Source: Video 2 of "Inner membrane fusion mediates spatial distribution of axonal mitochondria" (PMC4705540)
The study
The authors film mitochondria in single motor neuron axons in the segmental nerves of dissected Drosophila third-instar larvae. They track the movement, size and shape of each mitochondrion by computer and ask how local interactions between mitochondria relate to their distribution along the axon.

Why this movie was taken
It is one of a set of examples of how individual axonal mitochondria behave, including both stationary and moving ones. Mitochondria carry mito-GFP, expressed with the SG26-1 Gal4 driver so that a single axon can be followed; they appear white on black. The genotype is most likely control (SG26 > mitoGFP), but the legend does not state it. Single panel, widefield fluorescence, 100x oil objective, room temperature. For this type of recording the imaged region lies about 500 µm from the ventral ganglia. One frame every 2 s; the number at lower left is time in seconds, from 744 to 1364 (about 10 min, part of a 40 min recording). Scale bar 5 µm. Which end of the axon is nearer the cell body is not stated.

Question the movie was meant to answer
What happens when mitochondria in the axon meet, and do their number, size or shape change over time?

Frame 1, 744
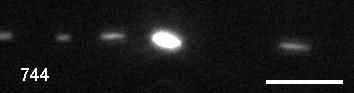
A larval motor axon depends on mitochondria made and renewed largely near the cell body, then distributed along a process hundreds of micrometres long to supply ATP and buffer calcium. In other work on fly axons, kinesin-1, coupled through Milton and Miro, carries them outward along microtubules, dynein carries them back, and many remain parked for long periods. Because the axon is so narrow, a travelling mitochondrion must pass close to parked ones. Such meetings could end in passing, stopping, brief contact or fusion through Marf and Opa1, while Drp1-driven fission could divide an organelle; the movie tests which of these occur and whether number, size or shape changes.

At this moment about 23 µm of one axon holds five mitochondria in single file, one of them cut by the field edge. Mito-GFP marks the matrix, so the axon itself is dark. Four are thin, dim and roughly 1–2 µm long, aligned with the axon as expected for organelles lying along microtubules. The fifth is about as long but much wider and saturates the detector, so its width is exaggerated; it may be one swollen, matrix-rich mitochondrion or several clustered below the resolution limit. A single frame cannot show which are moving.

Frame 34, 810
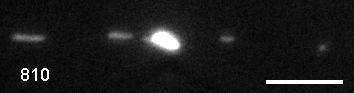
Moving mitochondria are passing parked ones in this axon, with no visible lasting fusion. A small mitochondrion caught up with the thin parked one, overlapped it for about 15–20 s, then separated at about its original length. It paused against the large bright one, and a similarly sized organelle emerged beyond; timing suggests the same one, although saturation hides the passage. It covered roughly 11 µm in 66 s, including pauses. A second small mitochondrion first backed up by about 0.65 µm over 6 s in open axon, then resumed, passed the thin one, and now abuts the bright one. That brief reversal, with no neighbour touching it, probably reflects switching between opposing motors. The short contacts probably reflect steric crowding or tethering rather than matrix mixing, although transient exchange would be invisible with a single marker.

The thin parked organelle shifted about 0.5 µm with the traffic, perhaps nudged or dragged. Another mitochondrion left the field in the same direction, and a longer one entered behind, so net traffic runs mostly one way. A dim speck appeared near the departing organelle's trailing end, drifted slightly back and then stayed; it could be a fission fragment or a new arrival moving oppositely.

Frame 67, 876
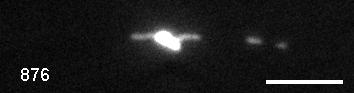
Traffic in this axon now runs both ways. The dim speck left its pause and apparently crossed an oncoming small mitochondrion; a similar speck later appeared beyond the bright organelle, a match if it averaged about 0.7 µm/s. Another speck now approaches from the same end. This favours an independent, oppositely directed traveller over a stationary fragment, although an origin by fission remains possible. Kinesin-1 and dynein probably drive opposing cargoes here, but unknown axon polarity prevents assigning them.

The longer, roughly 2 µm mitochondrion reached the thin parked one and overlapped it; their combined signal brightened, then dimmed as matrix signal moved toward the bright organelle. A small mitochondrion, probably the one abutting there earlier, emerged beyond it, followed by a thin projection that is probably the long organelle's leading end. The thin mitochondrion appears to have advanced about 1.5 µm to contact the anchored bright one, perhaps dragged or briefly motor-driven. Saturation hides identities and any fusion.

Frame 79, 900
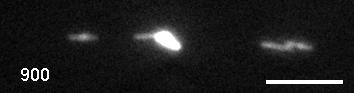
The axon is sorting out its crowded mitochondria without any visible lasting fusion. The long mitochondrion pulled clear of the bright one at about 0.25 µm/s, still roughly 2 µm long, while the thin one stayed docked behind. This confirms that they were separate organelles passing each other.

The oncoming speck ran faster, at about 0.6–0.8 µm/s. It crossed a small mitochondrion and the long one, and a matching speck reappeared beyond the bright and thin pair about 8 s later. It then nearly stopped on meeting another incoming mitochondrion about 1.9 µm long, and now probably lies over it as a brighter middle. Crossing at speed suggests separate microtubule tracks; the late slowing could be contact, drag or a motor pause.

Ahead, the long mitochondrion caught the slower small one just as another small one arrived from the opposite side. Their joint signal, about 3.3 µm, is shorter than their summed lengths and has a sideways step, favouring overlap over end-to-end fusion. Separation will test this.

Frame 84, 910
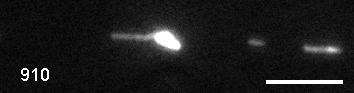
The three-way meeting is resolving mostly as a crossing. A small mitochondrion, about 1 µm long, left the trailing side of the group and moved back toward the bright anchored organelle at roughly 0.3–0.4 µm/s. It is most simply the oncoming one, although a reversal by the other small organelle cannot be excluded.

The long mitochondrion and a small one ahead were briefly separated by a dark gap, then the long one closed it. They now advance together at about 0.2 µm/s as a 2.4 µm signal, shorter than their combined lengths and brightest at the front. That favours overlap or tethering; fusion with incomplete matrix mixing is less likely but not excluded.

At the other end, the fast speck freed itself and resumed 0.8–0.9 µm/s, confirming that it lay over its partner and had only paused. The partner kept its 1.9 µm length, advanced at about 0.3 µm/s, and has just reached the stationary docked thin mitochondrion. Their signals now run together, too early to call fusion.

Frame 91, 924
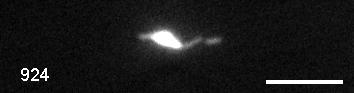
The axon keeps sorting its traffic, and the incoming 1.9 µm mitochondrion is probably now passing the anchored bright one. Its trailing end ran up to the docked thin mitochondrion at about 0.25 µm/s, leaving only a stationary stub of roughly 1 µm. A thin process then emerged beyond the bright body. An organelle keeping its earlier speed of 0.3 µm/s would arrive about then, so passage is favoured over fusion, although saturation hides the swap and the docked organelle could instead be moving through. The emerging part bends, perhaps following microtubules around the bulky obstacle.

The small oncoming mitochondrion paused for several seconds, ran at about 0.4 µm/s, then almost stopped as the emerging tip came close. This may be steric hindrance or simply another motor pause.

The joined pair accelerated to about 0.4 µm/s and shortened slightly before leaving the field together, supporting sliding overlap. They never separated in view, so fusion remains untested.

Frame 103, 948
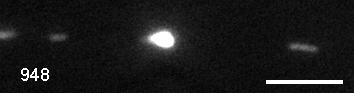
The 1.9 µm mitochondrion has passed the anchored bright one. It emerged as a free rod still about 1.9 µm long and ran on at 0.4–0.5 µm/s, then slowed to about 0.2 µm/s with nothing visible near it. The matching length argues against lasting fusion or fission, and slowing in the open probably reflects motor regulation rather than obstruction.

The small oncoming mitochondrion probably slipped past the rod within 4 s and crossed behind the bright body, since a 1.1 µm organelle appeared beyond it about 8 s later, as expected at 0.5–0.6 µm/s. It then paused, jumped at about 0.7 µm/s and slowed again, still about 2 µm short of another incoming mitochondrion.

Within a few seconds of that exit, the bright complex became compact: its docked stub shrank to about 0.6 µm and the body's far end drew in by about 0.3 µm. The thin mitochondrion may have slid alongside the bright one or fused with it, which makes this a candidate fusion between a moving and a stationary organelle. Alternatively, it may be the organelle that left, with the oncoming one now hidden, but the leaving organelle matches the 1.1 µm oncoming one better than the roughly 1.7 µm thin one. Saturation prevents a choice.

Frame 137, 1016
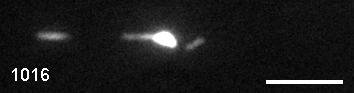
Oncoming mitochondria exchanged places again, most simply by crossing. The small oncoming organelle, still about 2 µm away, joined the incoming signal within 2 s; a brighter overlap then moved back through that signal at about 0.7 µm/s and left the field within about 6 s. From the incoming side a 1.4 µm mitochondrion pulled out ahead, toward the bright body, with a longer one behind. Its length exceeds that of the small oncoming organelle (1.1 µm), so two tandem travellers passed by one crossing organelle fit better than a reversal, though hidden identities leave that possible.

The 1.4 µm mitochondrion sped up and vanished into the bright complex, and a tilted organelle also about 1.4 µm long emerged beyond, favouring passage without lasting fusion. On the opposite side a thin process grew to about 2 µm at roughly 0.08 µm/s. No organelle had entered from the far side, so a new oncoming traveller is unlikely; the docked mitochondrion is probably sliding back out. The process is dimmer along its length than that organelle was, while the saturated part of the bright body shortened from about 1.65 to 1.4 µm, so a stretched organelle or a tubule drawn from a shared matrix is also possible.

The long mitochondrion brightened slightly, shortened to about 2.1 µm and nearly stopped. A dim extension at its leading end came and went, perhaps a passing speck. The 1.9 µm rod left the field.

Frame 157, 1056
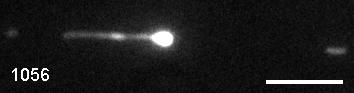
The newly parked mitochondrion resumed transport after reaching about 4 µm from 2.1 µm while its trailing end stayed nearly fixed. Its matrix signal dimmed as it lengthened and a slight sideways step appeared, so two overlapped organelles probably slid apart end to end. A single mitochondrion pulled out by motors at its front could look similar. My earlier reading of one shortened, parked organelle is therefore uncertain.

The 4 µm unit then advanced at roughly 0.1 µm/s into the docked process. If both kept their lengths, their tips should now overlap by about 0.8 µm, matching the bright spot; this favours sliding over fusion. The process itself had grown to about 2.9 µm, longer than the roughly 1.7 µm thin mitochondrion that docked and dimmer along its outer part, while the bright body rounded up from about 1.4 to 1.2 µm. Rigid sliding of the docked organelle alone cannot explain that length; stretching, a second overlapped organelle or a tubule drawn from the bright body could.

The tilted mitochondrion paused beside the bright body, then aligned with the axon and left at a variable 0.15–0.45 µm/s. Its near-constant 1.3 µm length suggests motor or track regulation rather than remodelling. Behind the chain, a dim speck is entering slowly.

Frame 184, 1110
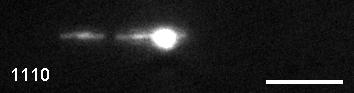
The chain is separating into its members, and traffic is now collecting at the bright anchored complex. Within 8 s the 4 µm unit broke apart: a 1.8 µm mitochondrion stayed behind, while matrix signal ahead overlapped the docked process and then shifted into the bright body. This supports two organelles sliding apart, though fission at that moment would look similar.

Small mitochondria kept arriving at about 0.1–0.4 µm/s and reached the one behind the gap. Twice a compact bright spot then crossed the gap and moved along the docked process toward the bright body, the first clearly entering it at about 0.4 µm/s, so small organelles probably slide past the waiting one; their exact identities are uncertain. A 1.7 µm newcomer followed at about 0.3 µm/s and met a 2.2 µm unit; together they span only 2.8 µm, brightest in the middle, favouring overlap over end-to-end fusion.

The docked process kept its outer end within about 0.6 µm, so it probably remains tethered as others slide along it. The bright body's saturated area broadened by about half while no organelle visibly separated beyond it. Accumulated cargo fits those arrivals, but the body's edges blurred in step, so defocus contributes. A faint tip now protrudes on its far side, perhaps the next mitochondrion emerging.

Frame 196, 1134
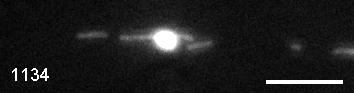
The backlog at the anchored bright body is clearing as mitochondria are released beyond it. One member of the chain crossed the gap onto the docked process, which brightened and then dimmed within about 12 s, while a 2 µm mitochondrion stayed behind almost still. A tilted mitochondrion about 1.6 µm long then emerged on the far side. Transit at about 0.3 µm/s would link the two events, supporting passage over fusion, though saturation hides the identity.

Just before this, a dim speck separated from the protruding tip and ran on at a steady 0.45–0.5 µm/s. It is probably a small mitochondrion that slid past, but a fission fragment pulled off by motors would look similar. A short stub stayed fixed there after both left, so my reading of that tip as simply the next mitochondrion emerging was incomplete; part of it belongs to something parked.

A new mitochondrion has just entered from the opposite end at 0.35 µm/s or more, heading toward the departing speck.

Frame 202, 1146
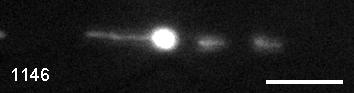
Another mitochondrion has been released from the bright body, so the stub I had called parked was a delayed traveller. Its tip crept outward, then within 2 s the whole organelle pulled free, about 1.7 µm long, and moved off at roughly 0.3–0.4 µm/s. The bright body is now compact on that side. Gradual freeing followed by a run suggests motors overcame a tether or crowding, though fission there would look similar.

The tilted mitochondrion ahead aligned with the axon and kept its length while running at about 0.4 µm/s, slowing at the end. A faster oncoming speck, about 1 µm/s, probably crossed the departing one and vanished into this organelle's signal as that slowing approached. The larger newcomer stalled at the field's far end and withdrew, probably reversing, although it may have overlapped the speck.

Behind the bright body, the waiting mitochondrion drew back briefly, then advanced to touch the docked process. A slight sideways step favours contact over fusion. Another mitochondrion is just entering behind it.

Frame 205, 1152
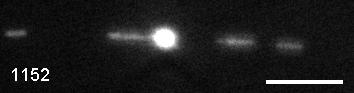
The small oncoming mitochondrion is crossing a second organelle. A dim speck reappeared behind the leading traveller, which then measured about 1.9 µm, so the earlier disappearance was most likely a passage. Within 2 s it was hidden by the follower. A faint tail, now about 0.5 µm long, appeared at the follower's trailing end and then stayed put. It is probably the speck emerging and pausing, since the follower grew from 1.8 to 2.5 µm, though fusion or stretching is not excluded.

Both outbound mitochondria slowed together, from about 0.3–0.4 to below 0.1 µm/s, while still about 1.4 µm apart. The follower may feel drag from its encounter, but the leader has already cleared the speck, so motor pausing is the simpler explanation for it.

Behind the bright body, the waiting mitochondrion advanced at about 0.3 µm/s along the docked process. Their joint length fell from 4.3 to 2.9 µm without the bright body moving, favouring sliding overlap. The newcomer is now fully visible, about 1.4 µm long, and accelerating.

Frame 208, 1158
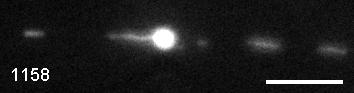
The small oncoming mitochondrion has separated from the outbound follower. A thin matrix-filled strand briefly linked them, then within 2 s it was gone, leaving a free speck that crept toward the bright body at about 0.2 µm/s, well below its earlier 1 µm/s. The sequence fits passage with a short tether, but a stretched tubule pulled apart by opposing motors, meaning fission, or smearing during exposure could look similar. This supports my reading of the tail as the speck emerging.

Both outbound mitochondria resumed running: the leader at 0.4–0.5 µm/s, still about 1.8 µm long, the follower at roughly 0.25–0.4 µm/s. Their earlier slowing was therefore a pause.

Behind the bright body, matrix signal shifted inward along the docked process while its outer end stayed fixed, so the waiting mitochondrion is probably still sliding along it. A faint shoulder on the far side may be another tip emerging. The newcomer slowed from about 0.35 to 0.1 µm/s some 4 µm short of this group, which suggests motor pausing rather than obstruction.

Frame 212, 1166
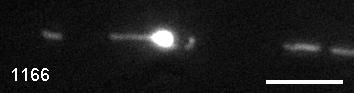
The bright body has released another small mitochondrion, which has just met the slow oncoming speck. The faint shoulder lengthened into a tip, then became a separate dim speck about 0.5 µm across with dark axon behind it. So the shoulder was emerging cargo, most simply a small organelle that had been passing, though a fission fragment is possible. The oncoming speck crept in at 0–0.3 µm/s, and the two now touch side by side as a bent, tilted signal. The offset favours contact on neighbouring tracks, but a crossing is not yet shown.

The outbound follower ran at 0.3–0.4 µm/s while the leader slowed almost to a stop, so their gap shrank from about 2.3 to 0.7 µm. The follower then slowed before contact, as a motor pause could do without collision.

Behind the bright body, the docked process thinned and evened out with its outer end fixed, consistent with the waiting mitochondrion having slid into the saturated area. The newcomer advances in stop-and-go bursts, reaching 0.5 µm/s.

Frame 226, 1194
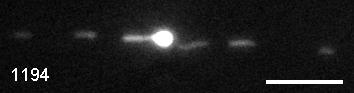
The axon is clearing cargo from the bright body in both directions, and one outbound mitochondrion may have divided. The 2.4 µm follower showed a dim tail that separated within 2 s as a roughly 0.7 µm organelle, while its front joined the leader and later left the field. The small one crept the same way at 0.1–0.15 µm/s, then stopped. This is a good fission candidate, although two overlapped mitochondria separating would look the same.

The touching specks parted: one ran outward at 0.1–0.25 µm/s while the other probably passed into the bright body, supporting a crossing. Another oncoming mitochondrion, at about 0.7 µm/s or faster, passed the stopped small organelle within about 4 s, leaving it in place, and now probably overlies the outward speck. A thin 1.8 µm organelle is emerging from the bright body, probably the one that had been waiting.

On the opposite side, the newcomer reached the docked process as a bright spot moved outward along it, probably the crossing speck. The newcomer then slid in as the process brightened and its outer end shifted inward about 0.9 µm, so its anchorage is not permanent. Small organelles now lie behind it, moving away from the body, but their identities are uncertain.

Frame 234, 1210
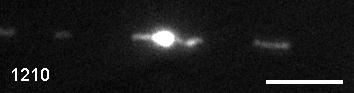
Mitochondria are exchanging places on both sides of the bright body, and the crossings again favour sliding over lasting fusion. The 1.8 µm outbound signal drifted outward at about 0.2–0.3 µm/s, stalled, and was overtaken by the 2 µm rod from the bright body. It then resolved into a 1.2 µm organelle running back at about 0.6 µm/s and a speck ahead of the rod. This supports my earlier reading of an oncoming mitochondrion lying over the speck. The oncoming one was apparently carried backward until freed, as expected of tethered cargoes with opposing motors, though transient fusion then fission could look similar. The rod kept its length through the encounter, and now probably touches the speck.

The returning organelle has met a tip newly protruding from the bright body, brightening where they overlap. The docked process retreated another 0.6 µm, so its organelle may be the one sliding through.

Behind it, a 1.1 µm newcomer probably crossed the retreating 1.5 µm signal, which split into two small pieces: separating organelles or fission. The small candidate fission product resumed outward transport and left, leaving its origin unresolved.

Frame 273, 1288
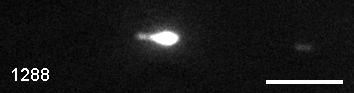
The axon has largely cleared its moving mitochondria, leaving the anchored bright body, its docked process and one dim traveller. The pair overlapping beside the body separated: one organelle ran outward at about 0.35 µm/s, and a 1.2 µm one appeared on the far side, paused about 8 s in open axon, then left at up to 0.75 µm/s. This supports crossing without lasting fusion. The outward rod also passed its speck, which stayed behind as it left.

A dim inbound organelle probably slipped through next, since one similarly faint and about 1 µm long emerged and ran outward at about 0.4 µm/s. It then stopped for nearly 20 s before resuming at about 0.2 µm/s, a pause with nothing touching it at first. Two specks appeared ahead of it; one left the field, while the other crossed the stopped organelle, reached the bright body at about 0.5–0.7 µm/s, rested against it for about 10 s, then vanished into the saturated signal.

The docked process barely moved throughout, weakening my idea that its organelle was sliding through. The body has just become narrower, with a brighter spot on the process. Its edges sharpened at the same moment, so a focus change probably explains the narrowing; the spot could be hidden cargo shifting.

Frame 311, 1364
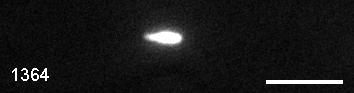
The axon has fallen into a lull in transport. The dim outbound mitochondrion left within 12 s, while a speck travelling the other way emerged from the docked process and crossed the rest of the field at about 0.7 µm/s, leaving by about 1304. The brighter spot on the process vanished as that speck appeared, matching the speck that had entered the body. My earlier guess of shifting hidden cargo was therefore probably a small mitochondrion crossing without lasting fusion.

After that, the only traveller is a mitochondrion whose tip appeared at the far edge around 1340 and again at 1346–1350, then withdrew; bleaching could hide very dim ones. The docked process withdrew about 0.5 µm over a minute, far slower than motor-driven runs, as the saturated body lengthened from about 1.55 to at least 1.8 µm and its far end advanced about 0.2 µm. Focus stayed mostly steady, so this is probably a real change of shape. The docked mitochondrion may be sliding alongside its partner or slowly merging with it; a single tapered outline now remains, and one marker cannot choose.

Across the movie, free meetings mostly ended in passing with lengths kept, while this anchored complex persisted; saturation and overlap leave fusion or fission there unresolved.

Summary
A larval motor axon keeps some mitochondria parked and moves others past them; in other work, kinesin with Milton and Miro, and dynein, drive this along microtubules (PMC7186335). Here one large, mito-GFP-saturated mitochondrion or cluster stayed anchored for ten minutes. At 744 a thin parked mitochondrion lay about 2 µm from it, and by about 864 it had apparently docked against it. Travellers ran both ways, at about 0.1–1 µm/s with frequent pauses, and repeatedly overlapped each other or this complex, then reappeared beyond it (810–948). One small organelle briefly backed up near 760 in open axon. Mitochondria queued behind the complex around 1110, and others emerged beyond it from about 1120 to 1166. At about 1168 one outbound signal left a small piece behind, which was either fission or two organelles separating. More crossings followed until about 1304. After that only one organelle touched the field edge (1340–1350), and the docked process withdrew slowly, leaving a single tapered complex at 1364. Probably motors, tethers and crowding together decide which mitochondria pass and which stay.

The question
The movie answers this partly. Most resolvable meetings ended in overlap, pausing and passing, with lengths roughly kept: the 1.9 µm rod beyond the bright body (924–948), the oncoming speck (1146–1158) and the rod overtaking its neighbour (1210) show this best. The study's legend lists this recording as an example of fusion between a stationary and a moving mitochondrion, but the text available does not name the pair. The best candidate is the thin mitochondrion and the bright body: after docking, no lasting gap was seen between them. The stub shrank as the body became compact near 936, and the process later reached 2.9 µm as the body rounded (1044), then was almost absorbed by 1364. Sliding overlap or organelles docking in turn could look the same, so the pixels do not prove fusion. The visible count fell from five at 744 to one complex at 1364, but entry, exit and overlap can explain that. The split near 1168 is the best fission candidate, also unproven. The saturated outline partly follows focus, especially its widening near 1110 and narrowing near 1286, and one matrix marker cannot reveal transient fusion.

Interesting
1. The anchored complex may be a partial traffic obstacle. Cargo gathered behind it and was later released, but organelles also paused in open axon, one for nearly 20 s (1254–1272). Moderate confidence. Compare pause frequency near and away from such bodies, at lower exposure, and use electron microscopy to learn whether it is one swollen mitochondrion or a cluster.

2. The docked process repeatedly lengthened and shortened, reaching almost 3 µm at 1044 and 1166 and nearly disappearing by 1364. It was dimmer when longer, and the saturated body tended to be shorter then, suggesting mechanical coupling. It could be a stretched or sliding mitochondrion, a tubule being drawn out, or different organelles docking in turn. Moderate confidence in the change, low in its cause. Photoactivate matrix GFP in the process: spread into the bright body would indicate a shared matrix.

3. An oncoming mitochondrion was apparently carried backward by an outbound one, then freed (1194–1210), suggesting a brief tether or transient fusion. Low confidence, since the identities were inferred. Two-colour matrix labelling, with Marf or Miro knockdown, could separate matrix exchange from motor-linked drag.

